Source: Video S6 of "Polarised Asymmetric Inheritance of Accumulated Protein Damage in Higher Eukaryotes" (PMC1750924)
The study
The authors express aggregation-prone polyglutamine proteins in cultured mammalian cells and ask how misfolded protein and its inclusions relate to cell division. They also examine intestinal tissue from patients and Drosophila neuroblasts.

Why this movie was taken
It is the comparison for movies of inclusion-containing cells. Living hamster O23 lung fibroblasts were transiently transfected with EGFP-HDQ74, a huntingtin exon-1 fragment with 74 glutamines fused to EGFP. Green is the only channel and reports where this protein is: even green means diffuse protein, while compact, very bright spots are expected where it has aggregated. There is no DNA, membrane or centrosome marker. The cell of interest was chosen because its protein is diffuse, with no detectable aggregates; other transfected cells are also in view. Single panel; each frame is a projection of 14 confocal planes about 1 µm thick. Images were taken every 10 min, starting roughly 16 h or more after transfection; 31 frames would cover about 5 h. No clock or scale bar is visible in the frames supplied.

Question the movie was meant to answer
How does a cell with diffuse polyglutamine protein behave over time, including whether it divides and, if so, how long that takes?

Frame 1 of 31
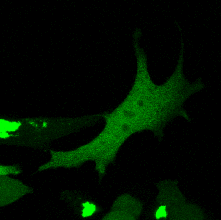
The fibroblast of interest is in interphase and holds its EGFP-HDQ74 in soluble or finely dispersed form: the signal fills the cell body and protrusions evenly, with no bright focus. Three small patches in the cell body exclude the protein. They are probably nucleoli, which would place an intact nucleus there, although no nuclear edge stands out because the protein seems about equally abundant in nucleus and cytoplasm. A huntingtin exon-1 fusion of this size is probably small enough to pass through nuclear pores. The cell is flattened and anchored by several tapering processes, as expected of an adherent, non-mitotic fibroblast.

Expanded polyglutamine can nucleate into aggregates that recruit further soluble protein. Neighbouring cells show that alternative state: one carries a large inclusion with smaller foci nearby, and its remaining cytoplasm is very dim, consistent with depletion of the diffuse pool, though lower expression could contribute. Other neighbours are still diffuse, so cells in the same culture differ in aggregation state.

The movie asks whether a cell without visible inclusions can divide, and how fast. In other cultured fibroblasts, entry into mitosis brings rounding, nucleolar disassembly and nuclear envelope breakdown, followed by furrowing and respreading, usually within about an hour or so. None of these has begun here.

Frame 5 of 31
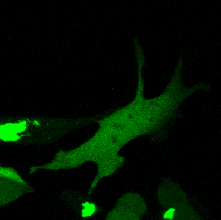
The fibroblast is still in interphase and is remodelling its adhesions and shifting its body, with no sign of mitotic entry over about 40 min. The three presumed nucleoli persist and move together toward the lower processes, so the nucleus is probably being carried along with the cell body. On the opposite side, the long upper process thins to a narrow stalk and small side protrusions withdraw, while a lower process lengthens and its base spreads. This is probably actin-driven protrusion balanced by actomyosin pulling on older adhesions; rounding for division would retract processes more uniformly.

EGFP-HDQ74 stays even throughout, without a bright focus, so visible aggregation has not begun despite continued expression being likely.

In the inclusion-bearing neighbour, the large inclusion and its satellite foci draw closer together. In other cells, dynein carries small aggregates along microtubules into a central deposit; that could be happening here, but cell movement or drifting of the inclusion could also close the gap.

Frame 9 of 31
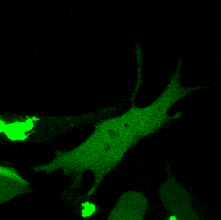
The fibroblast stays in interphase for another 40 min, about 80 min into the movie, and keeps crawling slowly. The three presumed nucleoli remain distinct and shift together toward the lower processes, so the nucleus is probably still intact and moving with the cell body. On that side, short, faint protrusions come and go before a broader one extends beside the long lower process. On the opposite side, the long upper process shortens slightly and its stalk thins near the body, while the flank's thin, ruffled margin withdraws to a smoother edge with one small spur. This probably reflects actin probing at one end and contractile detachment at the other, not mitotic rounding.

EGFP-HDQ74 remains even, with no visible inclusion.

In the inclusion-bearing neighbour, the large inclusion advances on its nearest satellite, which itself moves less, until the two nearly touch. This weakens the idea that transport of the satellite closed the gap; displacement of the inclusion, or of the whole cell interior, fits better.

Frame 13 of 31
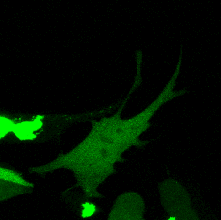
The fibroblast spends another 40 min, to about 120 min, migrating in interphase and becoming more clearly polarized toward its lower side. The faint protrusion beside the long lower process collapses within about 10 min. Cytoplasm then fills the gap between them, turning that narrow process into a broad, blunt extension. The presumed nucleoli follow, still distinct, so the nucleus is probably intact and being pulled forward.

The trailing lobe thins into a tapered tail with a fine terminal strand. The upper stalk's base moves with the body while its outer part stays almost in place, bending it. This suggests rear adhesions still hold while actomyosin draws the body away; short spikes left along the retracting flank fit this.

EGFP-HDQ74 remains diffuse, without inclusions, and evidently does not prevent crawling.

In the inclusion-bearing neighbour, the large inclusion and its nearest satellite now form one lobed mass, though saturated signal and projection cannot distinguish fusion from contact. The mass and its attached lobe advance together, further supporting bulk displacement.

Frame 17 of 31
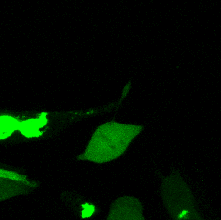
The fibroblast stops crawling and enters mitosis. It stays spread to about 140 min, although its broad lower extension narrows to a point. Within the next 10 min the long trailing tail and that extension pull in and its outline shrinks by about 40%; by about 160 min it is a compact, smooth-edged, lemon-shaped cell. Withdrawal on all sides contrasts with the earlier one-sided remodelling and fits the adhesion disassembly and cortical contraction that round other fibroblasts for division; no blebbing or fragmentation suggests cell death. The upper stalk persists as a shortening, beaded strand, so some attachment probably lingers.

The presumed nucleoli are still visible at 140 min and gone at 150. By 160 min EGFP-HDQ74 is partly excluded from a narrow band across the cell's middle, roughly at right angles to its long axis. This band is probably chromosomes near metaphase or early anaphase, so the nuclear envelope has probably broken down. In HEK293 cells with labelled DNA from the same study, diffuse polyglutamine protein is dimmer over the metaphase chromosomes in the same way. Thickening could hide nucleoli but would not by itself create a band.

EGFP-HDQ74 remains diffuse without inclusions; its modest brightening probably reflects cell thickening.

In the inclusion-bearing neighbour, small foci far out in a process move inward while the large mass advances only slightly, so the two converge from opposite sides.

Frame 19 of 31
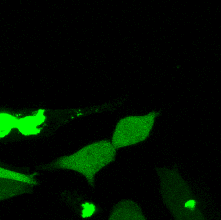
The fibroblast divides: by about 170 min a furrow has cut it into two similarly sized daughters joined by a narrow neck. It was last fully spread at about 140 min and half rounded at 150, so rounding to deep furrowing took no more than about 30 min. An actomyosin ring, positioned by the anaphase spindle, presumably drove the constriction.

The new division plane follows the excluded band seen at 160 min, which supports reading that band as chromosomes. The daughters separate along the line joining the cell's two residual tips; in other cells, retraction fibres left at such attachments help orient the spindle (PMC7614879).

By 180 min both daughters are respreading, the lower one faster, extending two processes as adhesions presumably re-form. The sisters now abut across a thin dim line, but a fine midbody bridge could persist, so abscission cannot be judged.

Both daughters inherit diffuse EGFP-HDQ74 at similar brightness, without visible inclusions, so its presence in this form did not block furrowing.

In the inclusion-bearing neighbour, the outlying foci keep moving inward while the large mass stays almost still, so bulk displacement alone cannot explain the gathering. In other cells, small polyglutamine aggregates mostly diffuse and only a few are carried actively (PMC6322900); retraction of the process could also contribute.

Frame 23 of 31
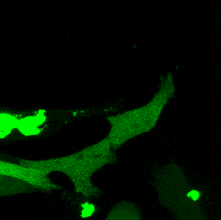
The two daughters leave mitosis and regain a spread, fibroblast-like form within about 40 min, rebuilding adhesions and pushing out protrusions, probably through actin polymerization. The lower daughter leads: its lateral process reaches and runs along a diffuse neighbour that is itself advancing, while its downward process widens into a foot. The upper daughter lags, then elongates away from its sister, its outer process growing most over the last 20 min or so.

The sisters stay in contact at the division site. Their junction broadens as they flatten, but a narrow dim notch marks it at 220 min, so spreading margins that abut or overlap seem likelier than furrow regression. A midbody bridge could remain, leaving abscission unresolved.

Small, faint excluded patches in the lower daughter may be nucleoli re-forming, though they are barely above noise. EGFP-HDQ74 remains diffuse in both daughters, without visible inclusions; its slight dimming fits flattening.

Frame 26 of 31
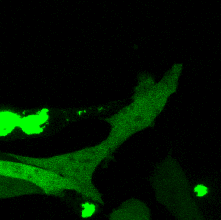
Both daughters settle further into interphase by about 250 min. The upper one now shows a distinct patch that excludes EGFP-HDQ74, seen from about 230 min onward, and the lower keeps several small ones. Their persistence makes re-formed nucleoli more likely, and so nuclei rebuilt in each daughter.

The upper daughter keeps extending away from its sister, then within the last 10 min pushes out a broad, faint, thin lobe from its flank, probably an actin-driven lamella. The lower daughter's foot tapers to a point, while the diffuse neighbour advances steadily and closes the gap between them. A thin dark line still separates part of their contact, so these are separate cells pressing together.

Between the sisters, the notch disappears and the junction becomes a smooth, tapering neck. This weakens my earlier case against furrow regression: a diffuse label cannot distinguish overlapping margins from shared cytoplasm, so abscission remains unproven. Neither daughter shows an inclusion.

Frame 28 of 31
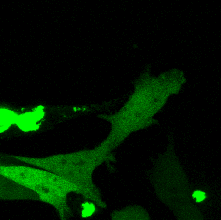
The two daughters reshape as interphase fibroblasts while still in contact at the division site. By 270 min the neck between them has narrowed, with a corner forming where it meets the lower daughter. Outward traction by the upper daughter could be stretching it, which favours a remaining contact or bridge over furrow regression, though abscission still cannot be judged.

The upper daughter stops elongating. Its flank lobe folds into a hook at 260 min and largely withdraws, while its pointed outer process spreads into a broad, ragged front, so actin-driven protrusion probably shifts to that end. A second excluded patch appears in line with the first, which supports nucleolar re-formation. The lower daughter's lateral process keeps its length but narrows as the dark gap beside the neighbour widens, and its foot stays thin.

The bright diffuse neighbour keeps advancing, its presumed nucleoli moving with it, and sends out a new process. In the inclusion-bearing cell, the large mass and small foci now retreat together by similar distances, as bulk displacement predicts. EGFP-HDQ74 remains diffuse in both daughters, without visible inclusions about 100 min after furrowing.

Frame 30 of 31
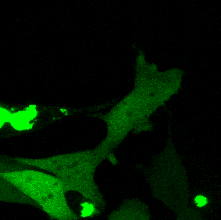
Both daughters keep reshaping their margins in interphase about 120 min after furrowing, without developing an inclusion of their own. The upper daughter's outer end forks as a second protrusion beside the blunt front sharpens to a point, while its flank spur broadens into a lobe. Several actin-driven fronts probably compete, and its presumed nucleoli make no clear outward advance. The lower daughter's foot widens until it overlaps a bright aggregate that was already there and hardly moves. A patch of very dim cytoplasm lies beside that aggregate, so it probably belongs to a separate cell whose diffuse pool is depleted. The sisters' neck persists, with abscission still unresolved.

The bright neighbour withdraws the tip overlying the lower daughter and widens its newer process, turning away as a gap opens between them. Contact inhibition of locomotion could explain this.

In the inclusion-bearing cell, the satellite foci compact and move in the same direction as the retreating large mass but faster, closing on it. Bulk displacement therefore does not account for all of their movement; process contraction or dynein transport could contribute.

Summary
EGFP-HDQ74 stays diffuse in this fibroblast, which crawls, divides and passes the protein to both daughters without forming a visible inclusion. From 0 to about 120 min the cell migrates in interphase, protruding toward its lower side while its rear processes thin and retract, probably through actin protrusion and actomyosin contraction. It is spread, with presumed nucleoli, at 140 min and half rounded without them at 150. At 160 it is compact, with an excluded band across its middle that is probably chromosomes, and at 170 it is deeply furrowed; a contractile ring presumably drove the constriction. By 180 min two similarly sized daughters are respreading, and by about 220 min they are fibroblast-like again. Excluded patches return in the lower daughter by about 220 min and in the upper from about 230, probably nucleoli in rebuilt nuclei. Through 290 min, the last imaged frame, both daughters reshape their margins, still joined by a neck.

A neighbour holds the alternative state throughout: a large inclusion in dim cytoplasm, probably because aggregation has depleted its diffuse pool. The inclusion shifts first one way and then back. Small foci move inward even while it is almost still, so bulk movement alone does not explain their gathering.

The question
Yes: this cell with diffuse polyglutamine protein divides. Rounding to deep furrowing takes no more than about 30 min (spread at frame 15, half rounded at 16, compact at 17, furrowed at 18), two daughters are clear at frame 19, and recovery of spread shape takes until about frame 23, roughly 80 min after the mother was last seen spread. The movie answers clearly whether it divides, but only partly how long that takes. Nucleolar loss and the excluded band suggest that nuclear envelope breakdown falls between about 140 and 160 min, but without DNA or membrane markers neither it, anaphase nor abscission can be timed exactly, and mitosis could have begun before rounding. In two companion movies, O23 cells with a single aggresome also go from spread to two bodies within about 30 min, so 10 min sampling shows no clear difference in this step; in another, a cell with many inclusions stays rounded for hours. One cell of each kind cannot establish typical timing, and small aggregates below detection remain possible here.

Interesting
1. The upper daughter ends with two outer protrusions near the sites of the mother's two upper processes (frames 9 and 30). Faint specks stay fixed at those old tips (frames 20 to 24), and the daughter reaches one by frame 25 and nears the other by frame 30. In other cells, retraction fibres guide daughters back into the mother's footprint (PMC7614879). High confidence in the match, moderate in the cause. Test with membrane and integrin markers, or by cutting the fibres with a laser.

2. The sisters' neck persists, still broad, about 120 min after furrowing, whereas in a companion movie aggresome-cell daughters are joined only by a thin thread. It could be overlapping margins, a bridge beneath them or partial furrow regression; late abscission alone would not be unusual, since adherent human fibroblasts take 2-3 h (PMC5823655). High confidence that contact persists, low in its nature. Test by photobleaching one daughter and watching for exchange, with midbody markers and untransfected controls.

3. A compact aggregate crosses a dim diffuse neighbour, overlapping it at frame 19, straddling its edge at frame 24 and lying outside from frame 25. Very faint cytoplasm extends beyond the aggregate's own glow and past the neighbour's edge even while they overlap (frames 18 to 30). It therefore probably belongs to a separate, depleted cell passing over or under the neighbour, rather than being expelled. Moderate confidence, since projection hides depth. Test with a membrane dye and full z-stacks.

